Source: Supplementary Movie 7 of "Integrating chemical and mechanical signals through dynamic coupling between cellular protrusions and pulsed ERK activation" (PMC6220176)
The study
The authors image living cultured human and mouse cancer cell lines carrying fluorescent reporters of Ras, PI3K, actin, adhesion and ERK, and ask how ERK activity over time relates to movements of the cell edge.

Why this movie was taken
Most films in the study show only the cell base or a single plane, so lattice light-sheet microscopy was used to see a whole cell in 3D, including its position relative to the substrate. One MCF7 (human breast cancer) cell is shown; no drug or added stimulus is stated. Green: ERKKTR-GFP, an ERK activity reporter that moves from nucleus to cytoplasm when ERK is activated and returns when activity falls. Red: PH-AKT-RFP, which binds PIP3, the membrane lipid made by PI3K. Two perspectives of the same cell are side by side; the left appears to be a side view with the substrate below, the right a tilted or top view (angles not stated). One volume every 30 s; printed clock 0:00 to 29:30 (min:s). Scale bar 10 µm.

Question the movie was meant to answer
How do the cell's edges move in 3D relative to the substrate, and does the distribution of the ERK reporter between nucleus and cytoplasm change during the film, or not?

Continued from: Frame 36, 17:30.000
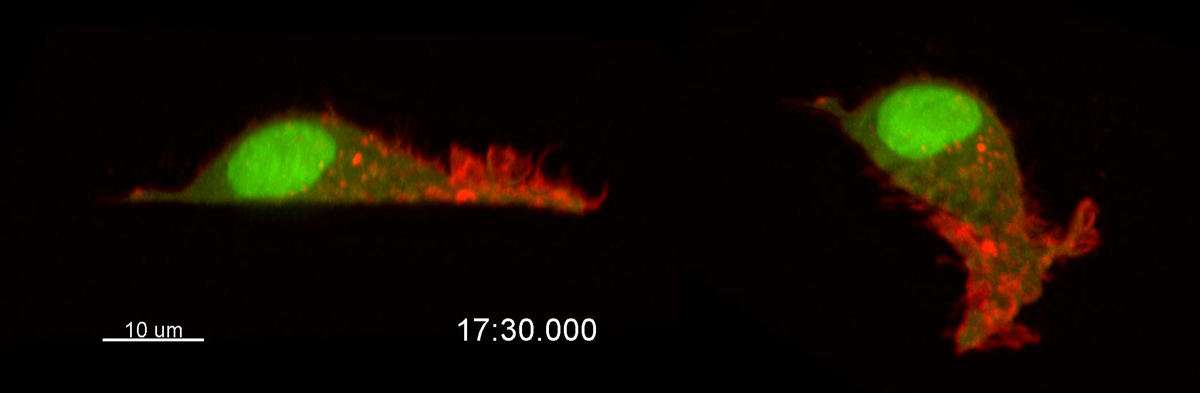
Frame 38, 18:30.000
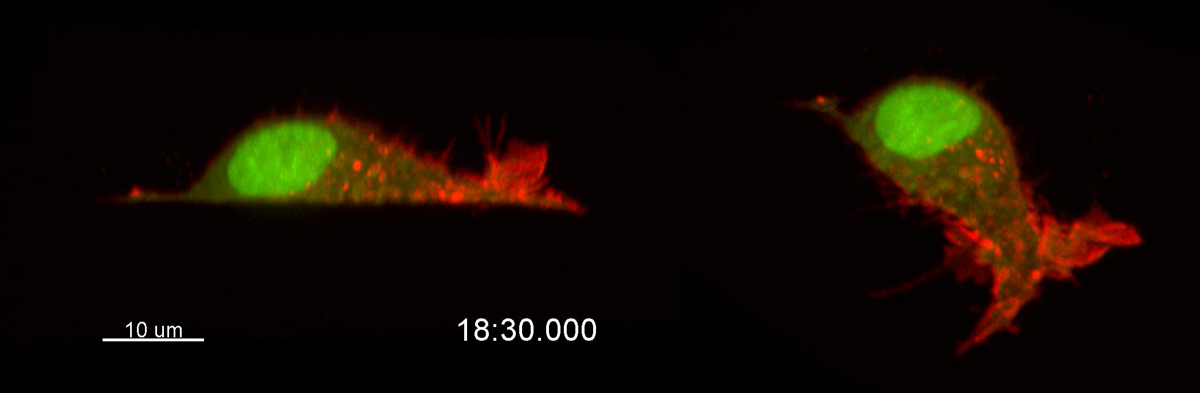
The cell is concentrating broad ruffling on the outer side of the long extension while the tip narrows to a tapered spike. The outer paddle folded into a wider, crumpled sheet by 18:00, then opened by 18:30 into large curved folds reaching about 4 µm farther than at 17:30. Actin assembly probably drives this growth, since unfolding the small paddle alone would hardly supply so much membrane. PH-AKT is bright along these folds, consistent with local PIP3 or overlapping membrane.

At the tip, the side ruffle shrank to a finger and then nearly vanished, and the upturned hook withdrew about 2 µm. The tapered end stayed in place, as adhesion would explain. On the opposite side, filopodia-like processes appeared before a faint web reopened among them, one thin process extending well beyond it.

The surviving compact PH-AKT body at the neck was no longer distinct by 18:00, further weakening the case for a macropinosome, although PIP3 loss could hide one. The short end holds steady, and ERKKTR remains strongly nuclear.

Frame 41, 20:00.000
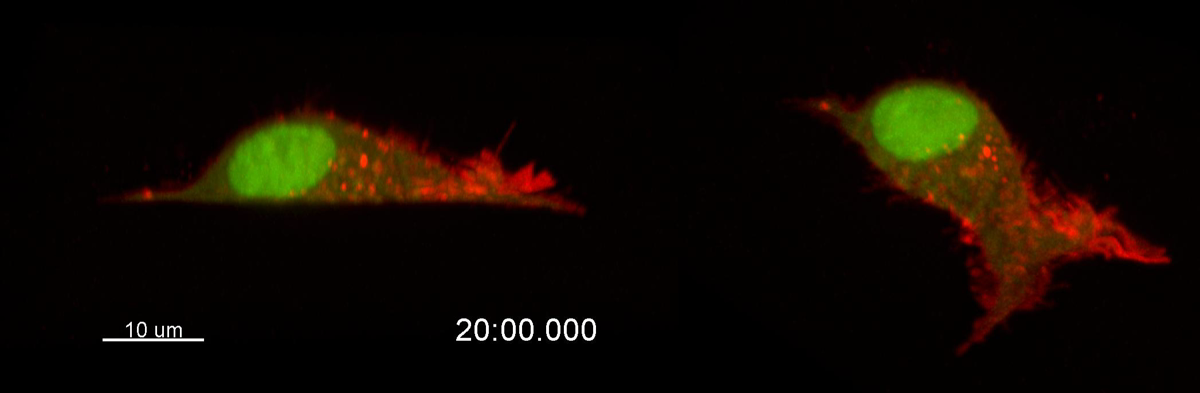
The cell is turning its outer ruffle into a thicker side branch, so the long extension now forks. By 19:00 the folds had opened into a rounded fan about 8 µm high on a narrow stalk. At 19:30 the fan turned edge-on and a second sheet rose nearer the cell body; by 20:00 the branch was a low, broad-based wedge reaching about 3 µm farther than at 18:30. The dim cytoplasmic ERKKTR signal fills the wedge's base, so cytoplasm has entered behind the membrane sheets. Actin-driven protrusion followed by new adhesion could stabilise it, though its tip still looks folded and lifted.

The original tapered tip holds its position, while the web on the opposite side shrank to spikes by 19:00, and thin fringes then spread along both flanks of the extension. PH-AKT is dimmer in the open fan and bright in the edge-on folds, again implicating stacked membrane alongside any PIP3. ERKKTR remains strongly nuclear, so branching begins without a detectable cell-wide ERK rise.

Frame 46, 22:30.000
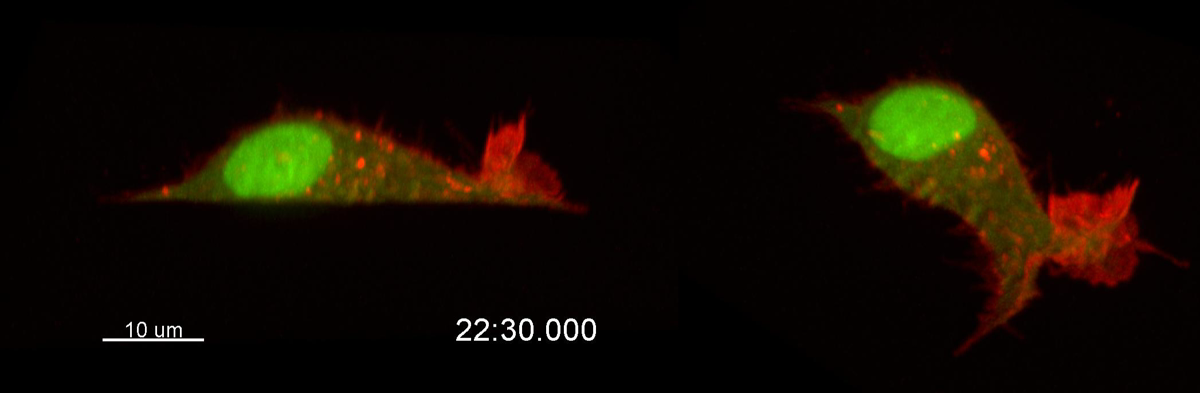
The cell is drawing the side branch back and rebuilding it as a large ruffle, so the branch was less stable than my last note suggested. By 20:30 its pointed end had lost about 4 µm of reach and folded upward. By 21:30 its broad base had narrowed and the membrane had gathered into a spiky rosette. It then opened into a ribbed blade about 7 µm tall, and by 22:30 into a fan nearly 9 µm high with a rounded second sheet. Weak adhesion, perhaps with contraction, would explain the withdrawal. The regrowth probably combines unfolding with new branched actin around bundles, which would look like the ribs.

PH-AKT is bright in the compact rosette and dim across the rounded sheet, again implicating stacked membrane, though PIP3 may differ too. Faint ERKKTR signal in the stalk shows that cytoplasm still enters it.

The tapered tip holds its place, apart from a brief lobe at 21:30, while the opposite fringe withdraws to spikes. ERKKTR remains strongly nuclear, so this collapse and regrowth come with no detectable cell-wide ERK rise.

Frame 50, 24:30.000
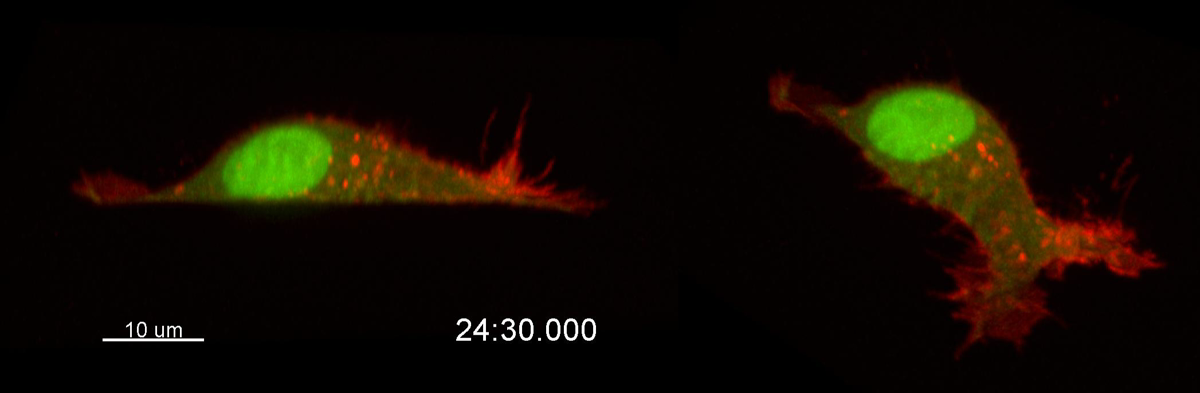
The cell now gives its strongest sign yet of macropinocytosis, while protrusion restarts at its other ends. By 23:00 the outer fan had curled into a cup about 6 µm wide, with PH-AKT-rich rims around a hollow; by 23:30 this had collapsed into a dense mass. Ring-like PH-AKT bodies, 1–2 µm across, then appeared inside the outline of the neighbouring extension, as new macropinosomes would. By 24:30 they had faded to curved arcs, with a compact bright spot beside them, which could reflect shrinkage, PIP3 loss or movement. Closure was not resolved, so curled surface folds remain possible.

The mass flattened into a low branch, leaving long filopodia-like spikes. Meanwhile the tapered tip filled out into a broad, low fan with little gain in reach, probably through branched actin between spikes. Its dim PH-AKT suggests a thin, unfolded sheet. The short end reached 2–3 µm farther, then widened into a lifted paddle.

ERKKTR remains strongly nuclear, so this renewed activity at three sites brings no detectable cell-wide ERK rise.

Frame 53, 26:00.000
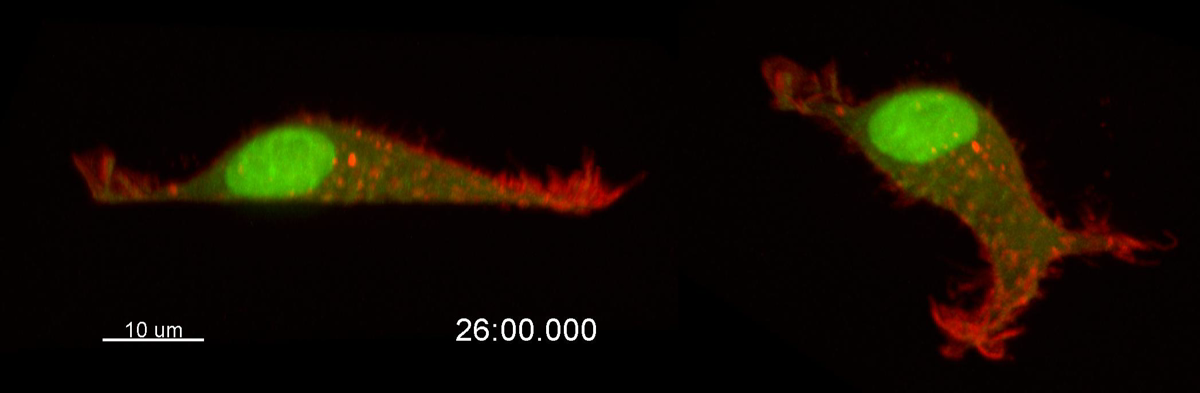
The cell folds its low sheets back into upright ruffles at both ends, so the renewed spreading did not become lasting advance. At the tapered tip, the fan's margins thickened by 25:00. A sheet then swung toward the opposite side with a long PH-AKT-rich fold along its outer edge, and by 26:00 it had curled into compact frills around a narrowed shaft. Actin probably keeps pushing these margins while weak anchorage lets them lift; curling would also concentrate PH-AKT without extra PIP3.

The outer branch thinned to a stalk containing cytoplasmic ERKKTR, with a slender, hooked process at its end. The short end's paddle folded up and lost about 1.5 µm of reach, then reopened as a curled ruffle 4–5 µm tall.

A ring-like PH-AKT body about 2 µm across is visible within the extension at 25:00, near the earlier arcs. No clear ring shows at 25:30, and a smaller one is there at 26:00, so they need not be the same body. They could be macropinosomes, persisting or newly formed, or curled surface folds. ERKKTR remains strongly nuclear.

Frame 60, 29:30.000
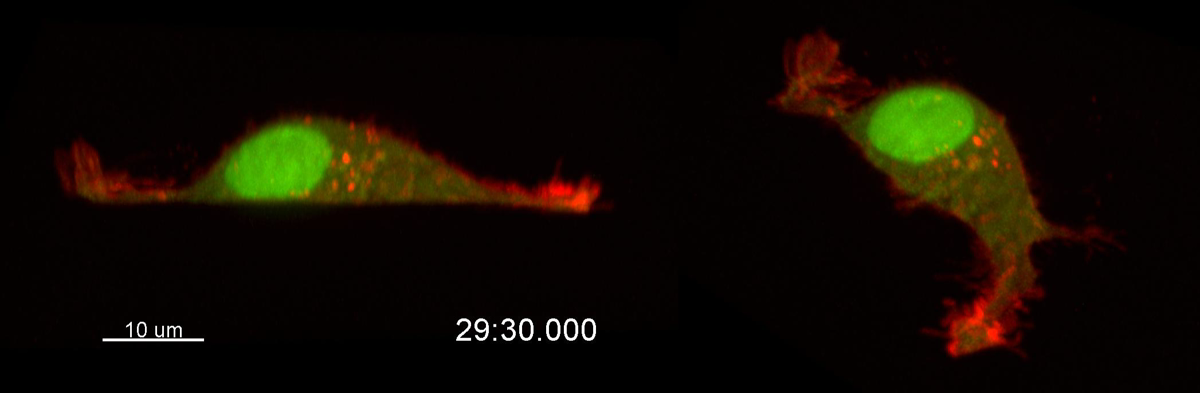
The cell ends the film still ruffling at both ends while its outer side branch withers. At the tapered tip, frills opened by 26:30 into a curled sheet about 4–5 µm wide, rose into an upright blade by 27:00, then collapsed by 27:30 into a low mass about 4 µm high. PH-AKT is most intense while this mass is compact, at 27:30 and again at 29:00, and slightly less so at 29:30, consistent with stacked membrane plus perhaps local PIP3. The outer branch thinned to spikes and its hooked process disappeared, as fading actin support would allow. The short end rebuilt a ruffle 6–7 µm tall, reaching 1–2 µm farther.

PH-AKT puncta become sparser in the extension but persist beside the nucleus, where a dim, rounded body about 1.5–2 µm across appears. Inward transport of macropinosomes could explain this, though PIP3 loss fits too and no body was tracked.

ERKKTR remains strongly nuclear, so nearly 30 minutes of continual 3D edge movement brought no detectable cell-wide ERK rise; brief or local ERK activity could escape this reporter.

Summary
This MCF7 cell remodels its edges continually while ERK activity appears low. ERKKTR reads out the Raf-MEK-ERK branch; PH-AKT reports PIP3 from PI3K, which can promote Rac-driven actin assembly. At 0:00 the cell has a domed body between a short end and a long, low extension. From about 2:00 to 5:00 spikes give way to lifted sheets. The short end raises a ruffle about 9 µm tall by 7:00, then declines to a low taper by 10:30. The long extension repeatedly opens sheets, folds them upward and crumples them, reaching about 10 µm at 12:00 and 13:30. A side branch containing cytoplasm forms at 20:00, withdraws, regrows as a ruffle and withers by 29:30. The short end ruffles again from about 24:00, reaching 6–7 µm. Branched actin probably drives the sheets, and weak anchorage probably lets them lift, so growth rarely becomes lasting advance. PH-AKT marks these folds brightly, but stacked membrane contributes. ERKKTR stays concentrated in the nucleus throughout.

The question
The movie answers the first part clearly for this cell: its edges extend along the substrate, lift off it, fold back and spread again. Compare the tall ruffles at 9:00, the low, curling tip at 14:00 and the upright short-end ruffle at 29:30. For the second part, the nucleus stays roughly 2.4 to 3.4 times brighter in ERKKTR than the cytoplasm. The ratio rises from about 2.4 to about 3 by 15:00 and does not fall back to its starting value, so any drift runs opposite to ERK activation. Brightness steps, such as at 17:30, affect nucleus and cytoplasm alike and come from the display. No sustained, cell-wide ERK rise is detectable despite vigorous movement. In another film of the same study, an MCF7 cell's reporter goes from about 2.6 times brighter in the nucleus to no brighter than the cytoplasm within about 30 minutes, so such a change would be visible. Whether this cell can respond was not tested, and small, brief or local ERK changes could escape. One cell cannot establish that ERK and edge movement are generally independent.

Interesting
First, the two ends may ruffle out of phase for part of the film. Their PH-AKT-rich areas grow together until about 5:30, run opposite from 6:00 to 17:00 and show no clear relation afterwards. They could compete for actin regulators or membrane, or be linked through tension. Confidence is low, because slow trends in one cell can look like opposition. Measuring both ends across many cells, then locally activating Rac at one, would test this.

Second, the cup at 23:00 and later ring-like PH-AKT bodies suggest macropinocytosis, a route for taking up nutrients. Confidence is moderate to low because closure was unresolved. Fluorescent dextran uptake with faster imaging, with and without PI3K inhibition, would distinguish vesicles from folds.

Third, the nucleus moves roughly 3.5 µm toward the long extension by 18:30, without net tip advance, and has mostly stayed there at 29:30. Specks outside the cell shift by less than 1 µm in the tilted view and in a different direction from most of the nuclear movement there, so drift does not explain it; its cause is not known. Contraction or microtubule motors could move it, testable with traction imaging and with myosin or dynein inhibition.

